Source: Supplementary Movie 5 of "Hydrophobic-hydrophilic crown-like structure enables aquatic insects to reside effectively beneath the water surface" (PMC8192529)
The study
Larvae of Dixa longistyla (Diptera: Dixidae) live just under the water surface with the ventral side facing it. The ventral side of the hind segments carries five crown-like structures with fine hairs, and the body ends in a terminal complex. The authors study how wettable these parts are and test what the crowns do, using electron microscopy, contact angle measurements, lowered surface tension, pull-off tests and swimming videos.

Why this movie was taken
To watch a larva moving spontaneously at the water surface, without forceps or pulling. It is a single-panel side view in ordinary colour light video. No treatment, stain or marker is described. The larva is presumably D. longistyla; the movie description says only "the larva". Recordings were made with a digital camera or a 1000-fps high-speed camera; which was used here is not stated. There is no printed clock or scale bar, and playback speed is unknown.

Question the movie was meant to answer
When the larva moves spontaneously, what happens to its position and to the water surface next to it?

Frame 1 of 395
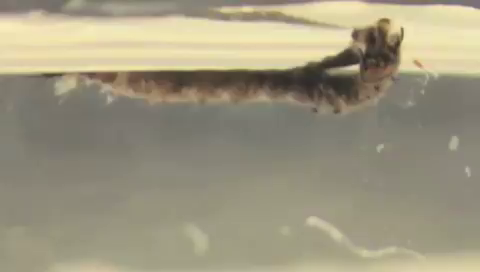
The larva is an air-breathing aquatic insect that lives suspended from the water surface; the study describes the surface-facing side as ventral. Five crowns on the hind segments carry fine hairs. If these resist wetting, each could hold a contact line and let surface tension support the body, while muscles bend and push the trunk beneath. The terminal complex of dixid larvae also bears the spiracles, so staying at the surface gives access to air. The movie tests whether this attachment holds when the larva moves by its own effort: does it slide, sink or break free, and does the water bend with it?

Here most of the trunk lies straight along the waterline, its upper edge level with the surface and its flank submerged, so the larva is attached along much of its length. The front body hangs slightly away from the film and the head is turned up so that the brown capsule reaches it. The dark arm and the second head-like shape above the waterline match the mirror image that the underside of the surface gives of a resting larva in the study's other side views, so the curved projection there is probably a reflected antenna. The individual crowns are not resolved. The surface beside the trunk looks nearly flat, though a shallow meniscus could be missed. One frame cannot show whether the bend is a held posture or part of a stroke.

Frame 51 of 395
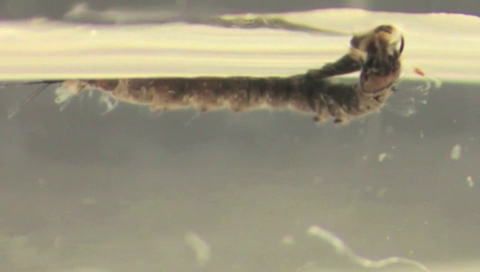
The larva holds its posture at the surface, with no stroke, slide or sinking. The straight trunk keeps its place among the surrounding particles, and the vertical shift is shared by the whole scene. Only the head swings slightly tailward and back, a small neck movement. Staying in place without visible effort fits passive support, with surface tension and buoyancy carrying the body and muscles probably only holding the bend. The water beside the trunk remains nearly flat, so any load on the surface is too small to see here.

The sharper view confirms the ends. The curled end has the rounded brown head capsule, turned up toward its mirror image, which would bring the mouthparts to the film; that may be a feeding posture, but no brush beating is resolved. Two dark-tipped stubs farther back fit the hooked prolegs that dixids carry on the front abdominal segments. Long dark hairs fan along the waterline at the opposite end, probably from the terminal complex. The prolegs point away from the surface, as in a larva resting normally in another movie of the study. By the usual dixid anatomy that would put the ventral side down, at odds with the ventral-up description, but it needs no twist of the body.

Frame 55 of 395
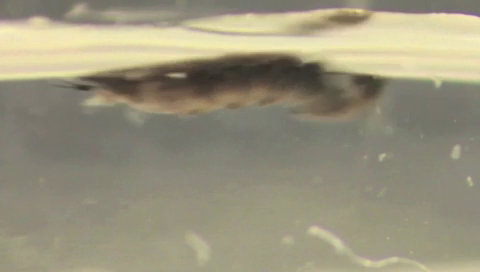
The larva has begun an active stroke, probably by contracting trunk muscles on one side and then the other. The head end first uncurls and swings out nearly straight, with the paired dark-tipped stubs still visible beneath it. It then bends sharply again, and the blurred front appears to fold back beneath the trunk. The hind end is drawn a short way toward the head, so the body moves as well as changing shape. Dixids are known to travel with such U-shaped bends.

As the front extends, a gap opens between it and the waterline, while the middle and hind trunk stay at the surface. This fits continued support by the hind crowns with a freer front body, though the crowns remain unresolved. The mid-trunk also bulges past the old waterline. The larva may be lifting the water film or sliding sideways along the surface; the oblique view and reflection prevent a choice.

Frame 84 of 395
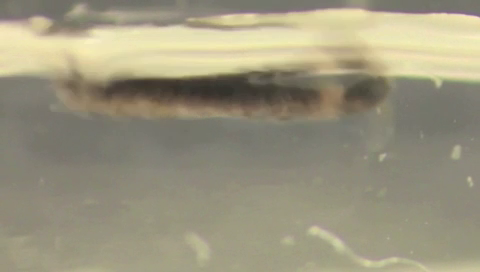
The larva completes one bend, glides tail-first along the surface, then begins another stroke. Its trunk first slides quickly by a little over a tenth of a body length, then goes on more slowly for about another tenth, so this is a glide rather than a full pause. Meanwhile the terminal complex swings up and its dark lobes spread, and the front body opens into a shallow hook with its tip at the waterline. The bright gap lies between the front body and its mirror image, so the front hangs below the film while the hind trunk meets it. The final blur marks renewed fast bending; the trunk straightens and drops back level with the waterline. It never sinks or detaches, so the surface probably supports it vertically while allowing it to glide.

The waterline beside the body stays nearly straight, although a bright lens-shaped patch on the surface changes with the posture, perhaps reflecting a slight curvature.

Three dark tufts show along the hind underside, in line with the paired prolegs. These would fit the ventral combs of other dixids, which again conflicts with the stated ventral-up posture. The ragged upper margin could carry the crowns, but remains unresolved.

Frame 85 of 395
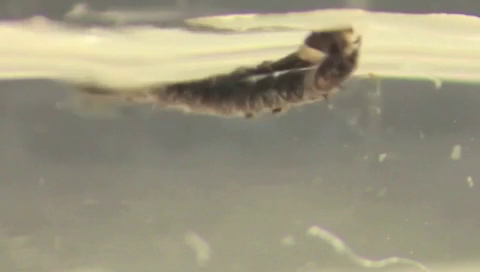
The larva turns its front body through a fast power stroke while its hind end stays at the surface, probably by strong contraction of the trunk muscles on one side. Within one frame the straight trunk tilts, and the head end swings up past the old waterline and folds into a tight hook. The front is now sharp while the tail is still blurred, so the front has probably slowed while the hind body is still being swung.

A thin bright seam, widening toward the head, now separates the front trunk from a matching dark mirror image with its own pale neck band. The front body therefore probably hangs just under the film instead of touching it. The seam tilts with the trunk, either because the larva turned across the surface, which would change its place in this oblique view, or because it pulled the water film up with it.

Beside the hind body, the waterline bows slightly downward, possibly a local dimple, though the angled view could mimic one. The larva does not sink or visibly detach, but the crowns' role remains inferred.

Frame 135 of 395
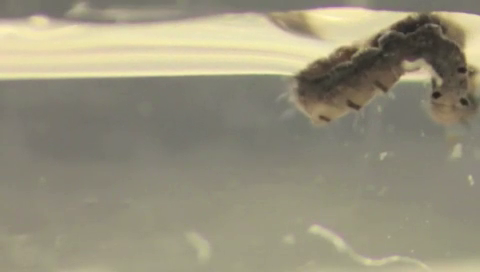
The larva swings round, travels headward, and ends with a deep stroke that drags the water surface down. First it turns its terminal complex toward us, with dark lobes spread at the waterline, probably keeping the spiracles open to air; the waterline beside it dips by up to about half a trunk width. It then holds almost still in a U. Next it stretches out headward, doubles up, and its hind end jumps after the front, ending well over half a body length from its start, though turning exaggerates this.

The front then folds beneath the hind trunk and sweeps out again as the hind trunk sags into a deep U. Segment muscles are probably passing flexion tailward. The film's edge follows to almost a trunk width below the undisturbed waterline, with a sharp crease above it, so the body is pulling the surface down while still attached. Within about two frames of the deepest point the trunk has straightened and the film has risen with it. This is as quick as surface tension would allow, but muscles may help.

The settled trunk shows three oblique combs and dark-tipped prolegs facing away from a pale-edged line of lobes, which may be the crowns' contact with the film. The pale crooked strip within the bend is a fixed object in the view, not part of the larva.

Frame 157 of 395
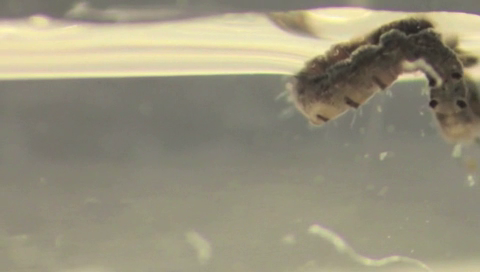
The larva pauses in a U, keeping its hind trunk anchored at the surface while it slowly lowers its front body. The three combs and the tail barely move. The front trunk creeps downward and rolls until the leading proleg tips lie level, then extends a little faster near the end. The leading prolegs move by about a third of the distance between the two pairs at most, and the fourth dark tip comes into view; the head itself is beyond the edge of the picture. Slow muscle shortening along the outer side of the bend, or relaxation of the inner side, would open the hook this way. This may set up the next stroke, though that is a guess.

The pause helps with the water question. The surface bands stay bent toward the tail while the hind body is nearly still, so this looks like a static meniscus held by the contact line rather than a passing wave from the stroke. Whether this resting curve is up or down is uncertain. The pale scalloped edge also keeps its place as the front moves, as a pinned contact line would. About five lobes can be counted, spaced roughly as far apart as the combs, which suits the five crowns, although their hairs are unresolved.

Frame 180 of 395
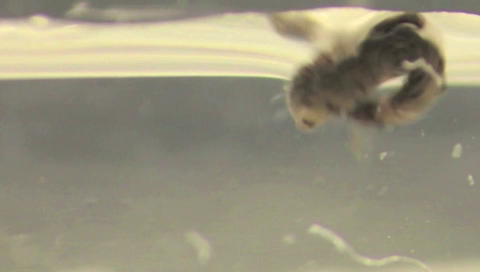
The larva makes no new stroke here: the movie jumps back to the fold seen just before frame 135 and replays it with each original frame held for about eight. The abrupt change from the open U to a tight ring is therefore a cut, and the slow opening is not shown to lead into this fold.

Slowed down, the fold shows the front body swept back beneath the hind trunk, probably by strong contraction of trunk muscles on the inner side of the bend. The body is most blurred as the ring closes; the ring then loosens into a clearer hook with the head beside the combs. The tail end stays nearly in place, so this phase of the stroke yields little travel. An orange-brown wisp hangs near the head, perhaps the mouth brushes or gathered debris.

The larva stays attached. The waterline, flat at first, begins to bow slightly down at the tail as the hook opens, so the deformation starts before the hind trunk drops. The scalloped edge is blurred, so continuous pinning at the crowns cannot be confirmed.

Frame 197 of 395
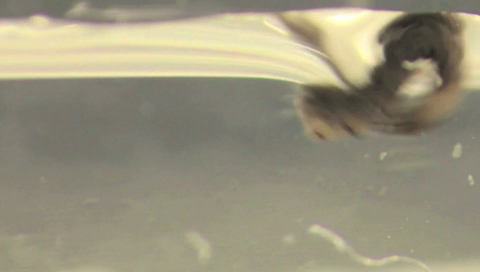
The larva's front body sweeps round the outside of the bend and now carries the hind trunk with it, still within the slowed replay of the stroke seen before frame 135. The front trunk is strongly smeared and the ring becomes rounder, with the head end tucked beneath the hind trunk. Meanwhile the tail end drops and shifts headward by about a third of a trunk width, turning the hind trunk from sloping to nearly level. Muscles probably keep the front strongly flexed while water resistance and the bend's reaction turn the hind body. Only two real steps are shown, each held for about eight frames, so the still stretches are not pauses by the larva.

The surface responds clearly: its bands slope steeply toward the hind trunk, and a sharp dark crease runs from the far waterline to mid-trunk. The still-attached body is probably drawing the film down, as the deep sag seen earlier at full speed also indicated, though the oblique view leaves doubt about depth. The pale scalloped edge is blurred, so pinning at the crowns remains unproven.

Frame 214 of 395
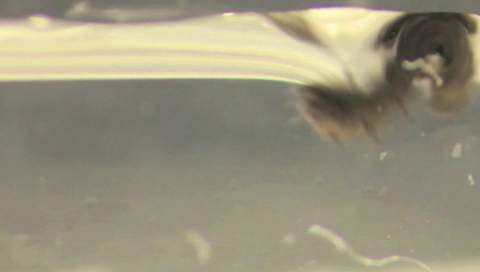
The larva passes its bend back into the hind trunk, then lets it relax, probably by contracting segment muscles behind the ring in turn. This is the deepest part of the stroke already shown before frame 135, now slowed about eightfold. The hind trunk sags from nearly level into a deep U while the front swings outward, partly out of the picture. By the end it has become shallower again, the combs have reappeared and the front is tightly curled. The tail moves slightly headward and then returns, so this phase yields almost no net travel.

The water film follows the trunk: as the U deepens, its bright edge reaches almost a trunk width, or about a tenth of a body length, below the undisturbed waterline. It starts to rise one original frame later as the trunk straightens. The film therefore probably stretches rather than letting go, although trunk rotation could add to the apparent depth. The crowns remain unresolved.

The dark upper curl is probably partly the bent front's mirror image, so the apparent closure of the ring is an unreliable measure of flexion. The pale crooked strip across it stays fixed while the body moves behind it, so it is not the line where body and film meet.

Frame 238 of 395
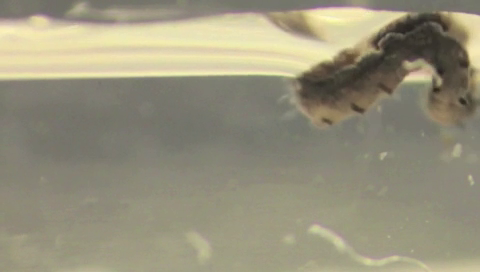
The larva ends the stroke and returns to its resting posture, with the hind trunk held at the surface and the front body hanging in a hook; this is still the slowed replay. The blurred, sagging U gives way in one original frame to a straight, sloping hind trunk with three sharp combs, probably as the muscles that bent it relax and elastic cuticle and surface tension help straighten it. The front then opens more slowly, widening the gap to the nearest comb and bringing its dark proleg tips back into view. This opening follows the stroke, so it looks like recovery rather than preparation for the next one. The tail ends only slightly higher and tailward, so there is almost no net travel.

The water film recovers with the body: its bands slope less steeply beside the tail, but a small bend remains. The pale scalloped edge reappears along the straightened trunk, so the contact line survived or quickly re-formed after the deep sag. This fits pinning at the crowns, whose hairs are still unresolved.

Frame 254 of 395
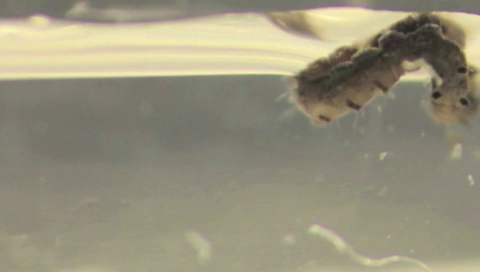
The larva rests at the surface and only finishes opening its hook; the slowed replay has reached the start of the pause already seen at frame 135. The front body lowers and rolls slightly, so the dark tips of its leading proleg pair come nearer to level and face us. This takes only two small original steps, probably small, unequal contractions or relaxation of muscles on the two sides. The three combs shift tailward and slightly up by about an eighth of their spacing while the surrounding particles stay put, so the hind trunk glides barely at all.

The surface bands beside the tail keep their bend with the body nearly still, again fitting a static meniscus under load. The pale edge along the trunk shows as separate, regularly spaced lobes that stay in place as the front turns. Repeated lobes at about comb spacing suit segmental crowns holding the contact line, but their hairs are not visible, so this remains an inference.

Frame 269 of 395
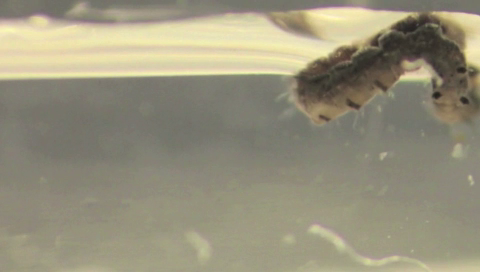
The larva does not move measurably here. The movie holds the same resting moment, showing in slow motion only the step from frame 135 to the next, so the stillness says little about how long the larva really rested. The hind trunk, three combs and proleg tips stay in place relative to the surrounding particles. The wisp beyond the leading prolegs changes slightly, which could be drifting material or mouth-brush movement.

The water surface is equally steady: its bands keep the same bend toward the tail, and the lobed pale edge along the trunk does not move, as expected of a contact line balancing a constant load. Holding position without strokes again fits passive support by surface tension, perhaps with buoyancy, while muscle tone probably holds the bend.

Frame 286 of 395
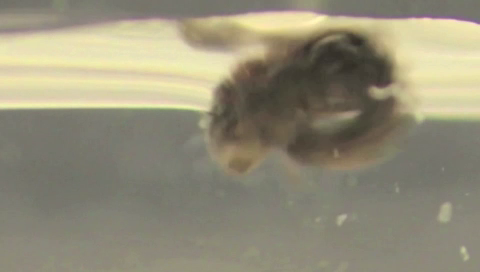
The larva does not break its rest: the movie cuts back once more to the same fold, now magnified about 1.4-fold and again slowed about eightfold. The apparent growth and descent, and the jump from open hook to closed ring, come from this edit.

In the larger view the body first appears as a compact, blurred ring with the front swept back beneath the hind trunk. One original frame later the front fans outward in an arc and a gap reopens inside the bend. Strong, one-sided contraction of the trunk muscles, followed by partial release, would do this. Against the surrounding particles the tail shifts only slightly tailward at about the same depth, so the fold itself gives little travel. The hind trunk looks foreshortened and its combs blur, probably through turning or bending.

The waterline bends slightly down at the tail, so attachment there survives the fold, although the lobed edge is too blurred to test pinning. The pale lump at the waterline stays where it was and belongs to a fixed object in the view, not to the mouth brushes.

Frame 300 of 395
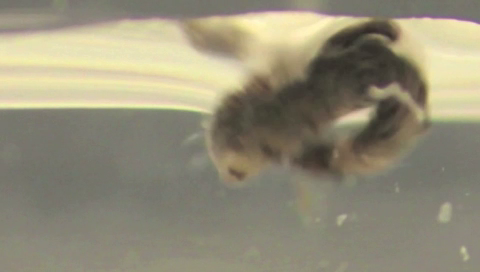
The larva is slowing at the end of the fold, with the front body settling from a smeared arc into a sharper hook. The bend has moved headward and the gap inside it has widened, while the front tip stays tucked beneath the hind trunk. The muscles on the inner side are probably easing while still holding the flexion. This is a single original step, already shown twice and now magnified, so it adds detail rather than another stroke. The tail stays almost in place beside the stationary particles, so there is almost no travel.

The water film stays attached, and its slight downward bend at the tail is unchanged or a little stronger. The pale crooked strip that crosses the front body, ending at the waterline, is the fixed object seen earlier, uncovered against the dark body as the front swings behind it; it does not trace the contact line. The crowns remain unresolved.

The orange-brown wisp has moved deeper with the stroke, so it could be mouth brushes or clinging debris, distinct from the fixed strip.

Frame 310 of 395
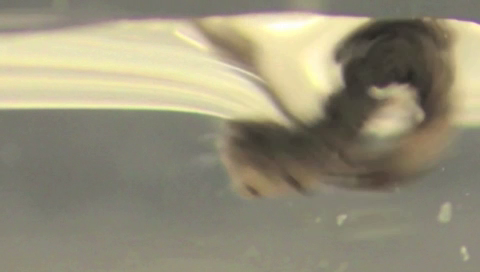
The larva sweeps its bent front body outward again, and the hind trunk is carried down with it, in the magnified replay of the one stroke. First the hook opens slightly; in the next original frame the front is heavily smeared, with the head end moved away from the tail and the gap inside the bend rounder. The hind trunk turns from sloping to nearly level, and the tail sinks and shifts slightly headward beside stationary particles. Muscles behind the bend are probably passing flexion backward, while water drag on the front turns the hind body. Net travel is still small.

The larger view shows how the film follows: a dark crease forms toward mid-trunk, then lengthens and sharpens, and the surface bands slope more steeply to the sinking tail. The deformation grows in step with the drop of the hind trunk, which supports a downward pull without detachment, but it is the same event seen before and not independent evidence. Pinning at the crowns remains unresolved.

The wisp keeps pace beneath the head, smearing with it, which favours mouth brushes or clinging material over free debris.

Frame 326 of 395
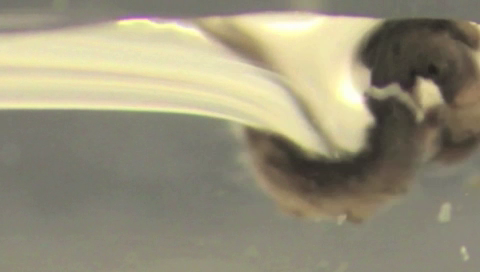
The larva passes flexion from the front ring back into its hind trunk, which sags into a deep U while the front body swings outward and the closed ring opens into an S-like curve. This is probably a wave of segment-muscle contraction travelling tailward, pushing water behind it. It is the same stroke shown again at higher magnification, so it cannot show that the movement is stereotyped. The two steps are two successive original frames, so the sag deepens very quickly in original time. The tail moves headward by about a third of a trunk width beside stationary particles. The combs almost vanish from view, suggesting that the hind trunk rolls as it bends.

The water film follows the inside of the U, its edge reaching almost a trunk width below the undisturbed waterline, and the dark crease lengthens with it. This is the clearest view of the body holding the film while pushing it down, although roll may exaggerate the depth. The pale crooked strip across the front is the fixed object, not a contact line. Individual crowns remain unresolved.

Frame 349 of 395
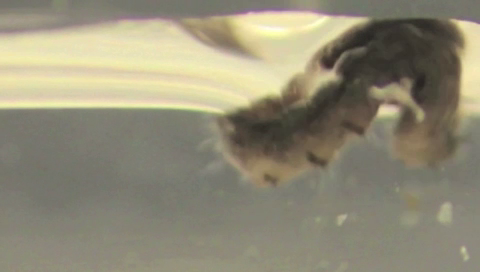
The larva recovers from its deep bend: flexion leaves the hind trunk, which straightens from a deep U into a sloping bar, while the front curls round and then hangs in an open hook. The segment muscles probably relax, with elastic cuticle and surface tension helping to straighten the body. The three combs return to view, so the roll reverses too. In this magnified replay the recovery takes just two original frames. Beside stationary particles, the tail moves back tailward by about a third of a trunk width and rises slightly, cancelling the headward gain of the sag, so this part of the stroke yields almost no net travel.

The water film rebounds with the body: the dark crease shortens toward the far waterline and the steep dip shrinks, leaving a small bend at the tail. The pale scalloped edge reappears where the trunk meets its mirror image, with matching lobes on both sides. Film and trunk rising together so fast is what a stretched surface pulling the larva back up would produce, but muscle and cuticle could contribute. A persistent or quickly re-formed contact line fits attachment at the crowns, though their hairs remain unresolved.

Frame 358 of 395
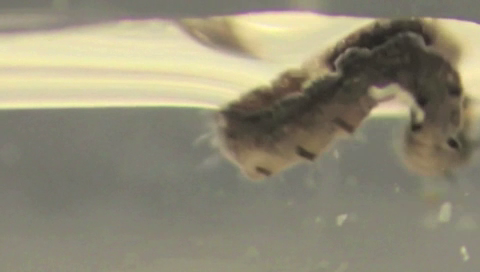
The larva finishes relaxing after the stroke, and its front body comes to rest in the open hook while the hind trunk settles against the film, still in the magnified replay. First the blurred front sharpens enough to show one dark proleg tip. One original frame later both tips of that pair are in view and the hook is slightly wider. Residual tension in the bending muscles is probably fading, so the front unrolls. The three combs shift tailward and upward by about a quarter of their spacing, yet the tail end barely moves beside stationary particles. This is therefore mostly straightening and slight roll, not travel.

The water film relaxes too: its bend at the tail becomes a little shallower. The pale gap between mid-trunk and reflection narrows, and the lobed edge runs more evenly along the trunk. A contact line resettling on repeated structures, possibly the crowns, would fit, though their hairs remain unresolved. The orange-brown wisp moves outward with the front, again favouring mouth brushes or clinging material.

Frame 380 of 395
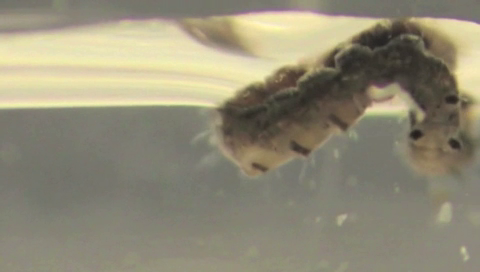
The larva returns to rest: its front body rolls back to the resting posture in the magnified replay of the settling first seen at frame 135. In two small original steps the leading proleg tips come nearer to level and face us more squarely, and another dark tip from the pair behind appears at the flank. Slight, unequal tension in the muscles of the two sides would do this. The combs shift about an eighth of their spacing tailward and upward while the tail end and nearby particles stay put, so the hind trunk straightens without travelling.

The surface keeps its gentle bend at the tail, as expected of a static meniscus under the resting load, though its upward or downward sense is uncertain. The lobes along the trunk and their reflections sharpen, and hind lobes are spaced about as far apart as the combs, which supports a segmental structure such as the crowns pinning the contact line. They lie opposite the combs. The larva rests the same way up in another movie of the study, so this is its ordinary posture, and the mismatch with the ventral-up description is unlikely to come from a roll. The wisp pales while the body is still, so mouth-brush movement or drifting material both remain possible.

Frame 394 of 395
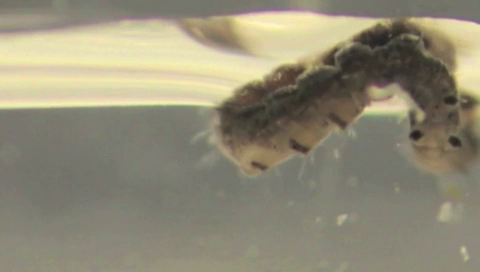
The larva stays at rest at the surface in the last part of the magnified replay, with only slight residual settling in two tiny original steps: the leading proleg tips come nearer to level, and the dark tip behind them projects more clearly past the flank. The combs shift barely at all. Weak, unequal tone in the front trunk muscles would explain this. The wisp beyond the head turns yellower while the body is still, so mouth-brush activity and drifting material remain possible.

The bend of the surface at the tail and the lobed edge along the trunk are unchanged, so the contact line again balances a steady load. Over the movie, the larva rested, glided tail-first, turned, moved headward, and made one deep stroke that was then shown twice more in slow motion. It never visibly sank or detached. The water film deformed with the trunk and recovered within about two original frames. This fits flexible, sliding attachment by surface tension, but the crowns' role remains inferred because their hairs were never resolved.

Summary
The larva lives hung from the water film: surface tension and probably buoyancy hold it up, while trunk muscles bend the body beneath. Playback speed is unknown, so times are frame numbers.
- Rest (1–51): it lay along the waterline without effort, head turned up to the film.
- Travel (52–123): a fast bend led to a tail-first glide of about a fifth of a body length (57–83). The larva then turned end-on, held still in a U (100–117), stretched out and doubled up, and its hind end jumped headward, ending well over half a body length from its start.
- Deep stroke (123–131): the front folded, and flexion passed into the hind trunk, which sagged into a deep U (129) and straightened by 131.
- Settling and rest (132–157): the front hook slowly opened.
- Replays: 158–277 repeat 123–137 with each frame held for about eight; 278–395 repeat them again, magnified 1.4-fold. They show no new behaviour. The deep stroke was filmed once, and its later "repetitions" say nothing about rhythm or stereotypy.

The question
The larva stayed at the surface throughout, neither sinking nor visibly detaching. Along the surface it slid both tail-first and headward in the early strokes, but the deep stroke gave almost no net travel. During that stroke the adjacent surface went down with the hind trunk: the film's edge followed it to almost a trunk width, about a tenth of a body length, below the undisturbed waterline (129; replayed at 206 and 326), with a sharp crease beside it. Trunk and film were back near their resting level about two original frames later. Smaller dips appeared beside the terminal complex at 95–98.

The movie's own caption reads this as a downward force curving the surface, with surface tension at once pulling the larva back up. The pixels support the coupled dip and quick recovery; they cannot separate surface tension from muscle and cuticle. The true depth is uncertain because of the oblique view and trunk roll, and the crowns' role is not tested here.

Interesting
1. Lobed contact edge opposite the combs (135–157). About five lobes at roughly comb spacing, mirrored in the reflection, are probably the five crowns holding the film. In the study's pull-down movies the film similarly stays on the crown-bearing side as it is drawn deep. Combs and prolegs, ventral in other dixids, face away from the surface here and in a normally resting larva, so the naming of the surface-facing side deserves checking. I am confident of the lobes, fairly confident of pinning, and unsure of the naming. Test: match landmarks to electron micrographs, then film the contact edge after wetting the crowns.

2. Sliding freely but held vertically (57–135). The larva slipped along the film in both directions, yet pulled the film down without letting go. Attachment may resist lifting off far more than sliding. That is a guess. Test: measure the force needed to drag a larva along the surface and to pull it under.

3. Film and trunk recover together (129–131). The stretched film could store energy and help straighten the body, saving muscle work. I have moderate confidence that it lifts the body and low confidence that it saves work. Test: film at 1000 fps at normal and mildly lowered surface tension while attachment holds, and with the larva fully submerged.

